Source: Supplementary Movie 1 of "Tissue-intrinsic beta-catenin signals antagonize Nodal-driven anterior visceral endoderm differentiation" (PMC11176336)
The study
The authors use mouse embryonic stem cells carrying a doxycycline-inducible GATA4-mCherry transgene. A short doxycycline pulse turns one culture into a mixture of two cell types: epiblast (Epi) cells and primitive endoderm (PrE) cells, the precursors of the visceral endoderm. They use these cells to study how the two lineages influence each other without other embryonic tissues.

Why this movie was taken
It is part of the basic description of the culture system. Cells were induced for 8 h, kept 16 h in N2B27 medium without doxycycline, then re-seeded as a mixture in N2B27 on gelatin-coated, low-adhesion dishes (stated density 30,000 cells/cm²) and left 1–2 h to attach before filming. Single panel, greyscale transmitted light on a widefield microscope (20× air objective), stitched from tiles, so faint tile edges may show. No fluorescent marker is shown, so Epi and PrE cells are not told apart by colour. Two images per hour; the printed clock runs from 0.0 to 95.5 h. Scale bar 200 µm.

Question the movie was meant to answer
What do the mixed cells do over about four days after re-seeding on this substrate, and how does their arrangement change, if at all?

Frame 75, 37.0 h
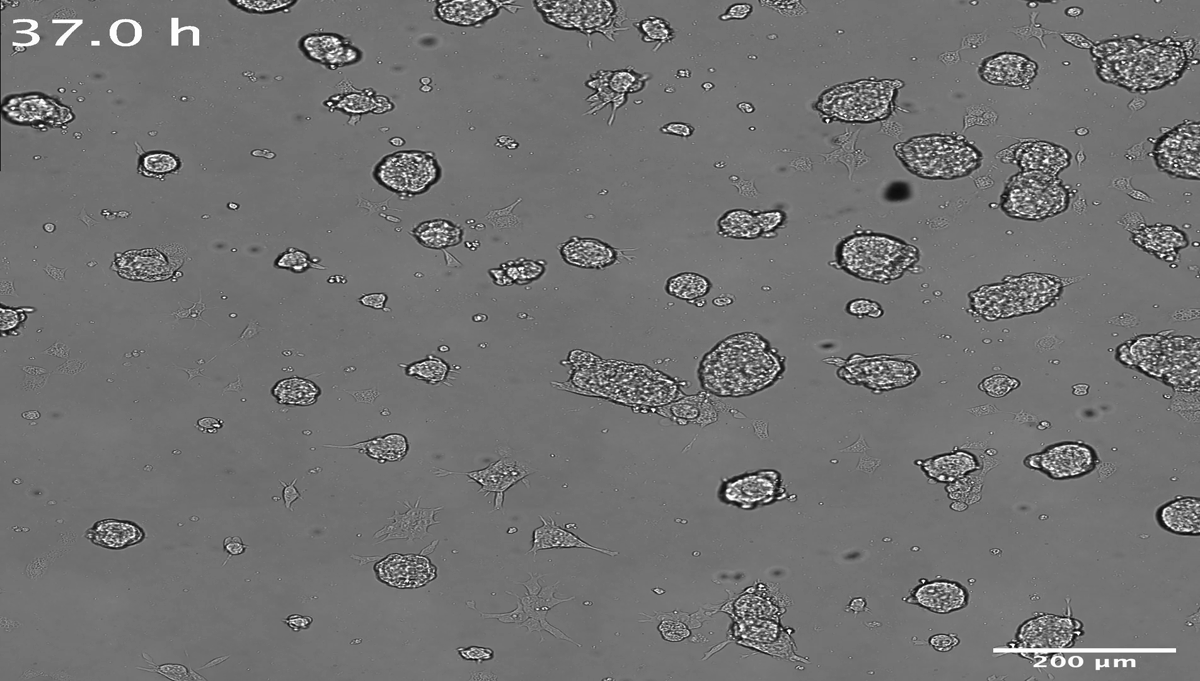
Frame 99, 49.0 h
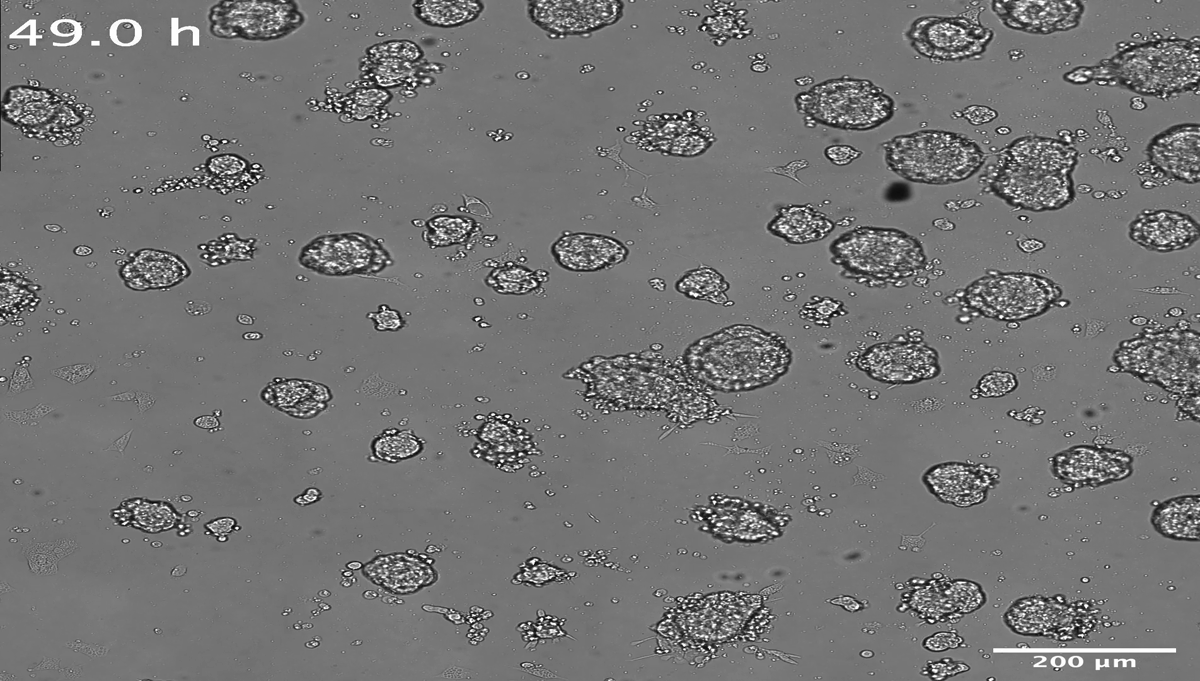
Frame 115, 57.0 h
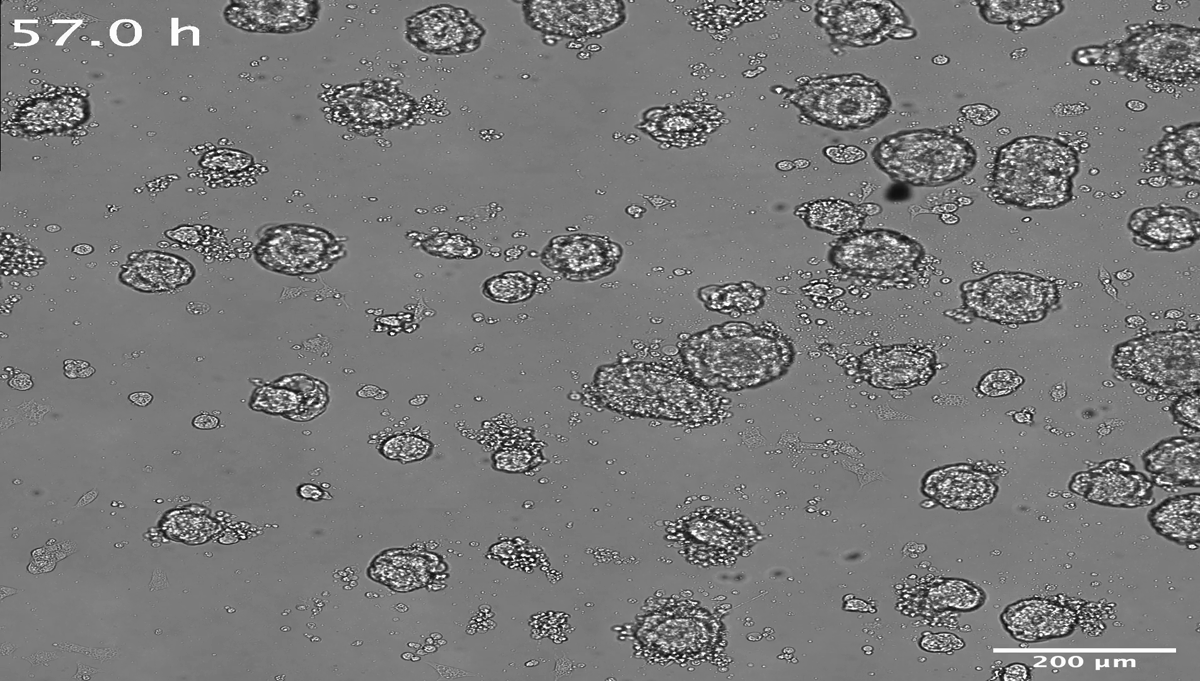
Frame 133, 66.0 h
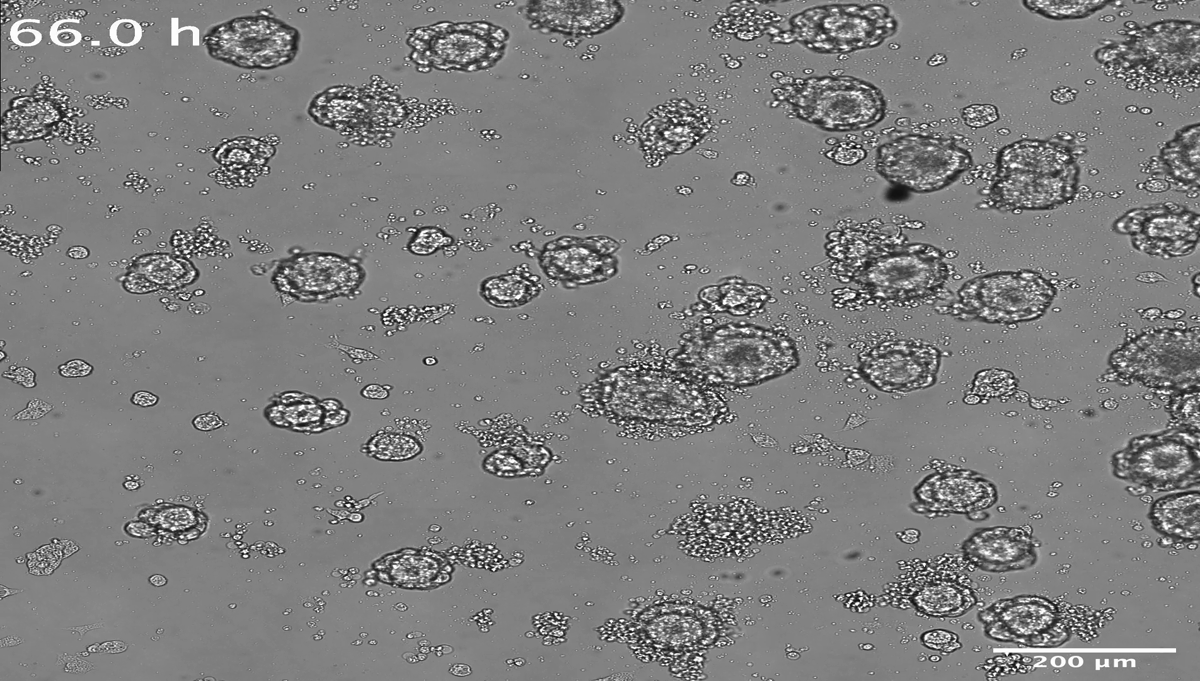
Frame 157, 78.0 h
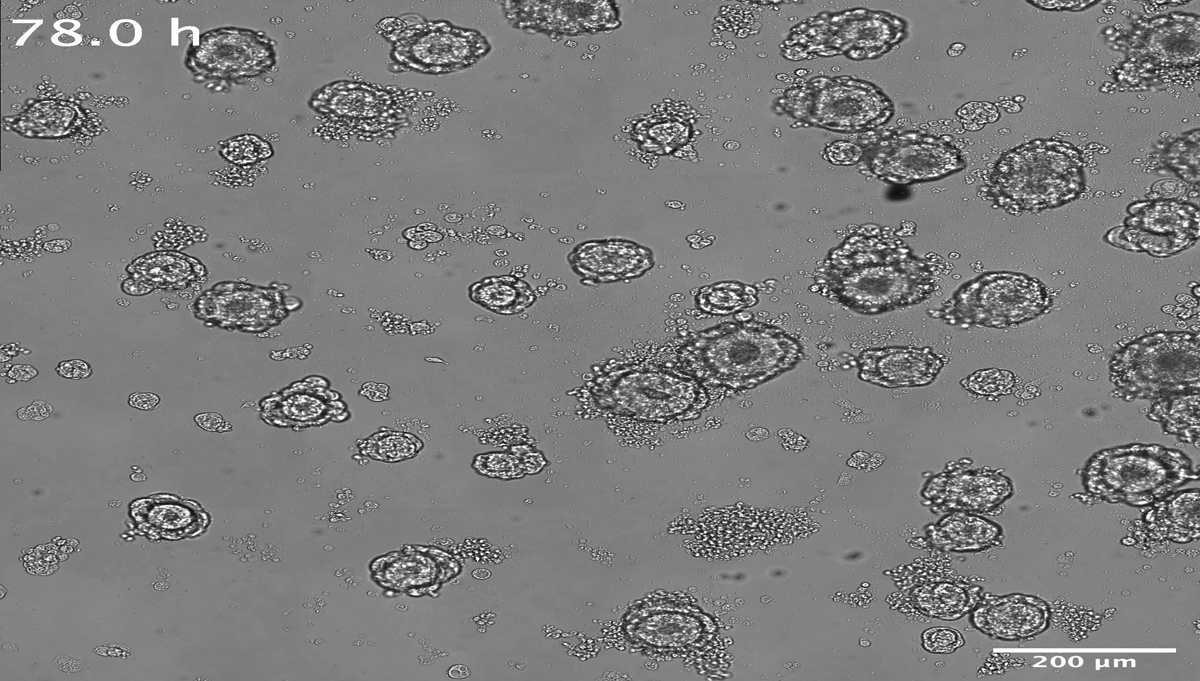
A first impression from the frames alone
Fusion competence seems to close at about the time rims appear: early contacts merge, late contacts stay as separate bodies. Seen: the necked pair, joined since it was a spread sheet, shares one outline by about 49 h and one interior by about 78 h. A shedding pair at the upper left also merges at about 51-57 h. Contacts made later do not merge by 95.5 h: the stacked lower-right pair (from about 76 h), the travelling aggregate against its neighbour (from about 81-85 h) and the ragged cap on a large aggregate (from about 60 h). The central pair touches from about 43 h without merging and is the awkward case, since its left member was still anchored then. Inference: a sealed outer epithelium or basement membrane may end the aggregates' fluid-like merging, giving a time window for fusion. The notes treat fusion as selective but do not order it by contact time.

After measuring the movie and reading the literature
Late-touching embryo-like balls stay separate; early rule unproven
In this one movie none of seven late contacts between small embryo-like balls ended in full merging, but only one of five early contacts between separate balls did either, so it does not show that forming an outer layer closes a window for fusion.

The first reader proposed that aggregates can fuse only before a bilayered rim appears. The tests this needs come first: equal-length contacts at known ages, junction stains and more fields cannot be had here. The count that could be made, early against late, does not establish a window: 1 of 5 separate-body contacts starting by about 55 h merged, and 0 of 7 later ones fully did. One merger among twelve would fall in the early group by chance with probability 0.42.

The necked pair does round into one body. Its neck goes from about 0.65-0.72 of lobe width at 28.5-34.5 h to about 0.95 by 46.5 h, and a shared rimmed interior appears about 70-78 h. But its cells had joined in one spread sheet by about 8-13 h; this is a sheet contracting. The absorbed lobe by the left central body is similar. The only merger between bodies that compacted separately is the upper-left pair, which met at about 49 h and shared one outline by about 57 h, both shedding heavily.

Late contacts gave no shared interior. The stacked pair kept two cores for 19 h. The travelling aggregate touched its partner from about 78.5 to 85 h and then left; others also parted. Two late contacts, including the cap, partly share an outer contour.

Early failures: the central pair stayed double; the future cap touched its large neighbour at 45-46.5 h, both rimless, and parted; a shedding cluster and the traveller parted; a rimmed visitor bumped a rimless aggregate twice without fusing. Strictly rimless contacts merged in 1 of 3.

Points against my own reading: three of the four early failures lasted only about 1.5-4 h, so they are weak evidence. Among contacts of about 7 h or more, the score is early 1 of 2, late 0 of 5, in the direction of a window though far from decisive. The central pair had been linked by spread cells at 24.5 h yet did not merge, so shared origin is not sufficient. Duration does not sort outcomes either. My contact-width and junction-darkness metrics could not tell merged from touching pairs.

A barrier remains possible. The paper shows laminin, apical outer faces and ZO-1 in finished aggregates, but no contact time course; text, Fig. 1 and keyword-searched supplements do not score fusion. Supplementary figure images were not viewed. The general idea is in print: ovarian spheroids stop coalescing as they gain a basement-membrane coat (PMC8358442), whereas lumen-bearing airway organoids fuse when freed of matrix (PMC8097322). Verdict: late non-merging is seen; a closing window is neither shown nor excluded.

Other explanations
1. Fusion window closed by an outer epithelium or basement membrane (about 25%). For: 0 of 7 late full mergers; upper-left pair merged early; fixed BELAs have laminin between layers, apical outer faces and ZO-1; precedent in ovarian spheroids. The early failures count less than they seem: 3 of 4 lasted only about 1.5-4 h, less than the 7 h of the one merger. Against: 2 of 3 strictly rimless contacts failed, one of them over 50 h; 2 of 7 late contacts partly share outer contour; rim timing varies (about 44-50 h in a top-right body, 70-78 h in the necked pair).
2. Too little contact time (about 20%). For: the necked pair took about 15-20 h to share an outline and about 45 h an interior; most late contacts lasted hours. Against: upper-left pair took about 7 h; central pair had over 50 h.
3. Shed cells block apposition, or disintegrating bodies only appear to merge (about 15%). For: debris fills the central junction; the only separate-body merger is between heavy shedders. Against: stacked pair fairly clean.
4. Projection overlap mistaken for touching: possible in single cases in widefield; cannot explain the necked pair's rounding.

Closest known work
Nearest: PMC8358442 (passages read): ovarian-cancer spheroids; early solid moruloids coalesce within 24 h, mature lumen-bearing blastuloids with a basement-membrane coat do not, and collagenase IV restores coalescence only uncommonly. Same: proposed loss of fusion at maturation. Differs: cancer line, matrix outside, tested directly; in BELAs laminin lies between the layers. Left as new: only the 0-of-7 late outcome in Epi/PrE aggregates, in one movie, with no shown cause.
PMC8097322 (passages read): lumen-bearing airway organoids fuse when free of Matrigel, so epithelium and lumen alone need not be a barrier.
PMC3994041 (passages read): embryoid-body outer layer gains polarity from about day 3-5 and has a barrier function; no hit on fusion.
PMC3925315 (passages read): embryoid bodies coalesce in suspension for 1-3 days; no fusion window in those passages.
PMC9534490 (searched): Epi/XEn model, no aggregate-fusion hit.
PMC7387529 (abstract only): spheroid fusion departs from the liquid-drop model.

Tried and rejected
A first, loose texture mask for the necked pair took in debris and was rejected; a stricter one worked as a positive control on the visible neck closing. The central-pair kymograph in a check used wrong centres and was discarded. The contact-width metric detects the traveller's parting (0) and the upper-left merger, but fails to separate merged from touching pairs: the stacked pair reaches 0.96 and the central pair 0.96, while the truly merged necked pair reads a noisy 0.43-0.90. Junction darkness is confounded too: merged necked pair -30 to -44 late, stacked pair -43 to -64. Outcomes therefore rest on frame-by-frame inspection by one observer, unblinded, plus the necked-pair neck curve. My earlier idea that contact duration separates outcomes was dropped (7 h sufficed once; 19 h and over 50 h did not). Frame differences show no repeated frames; one jump at frames 2-3 precedes the finding. The debris spot stays fixed in the crops, so drift is negligible.

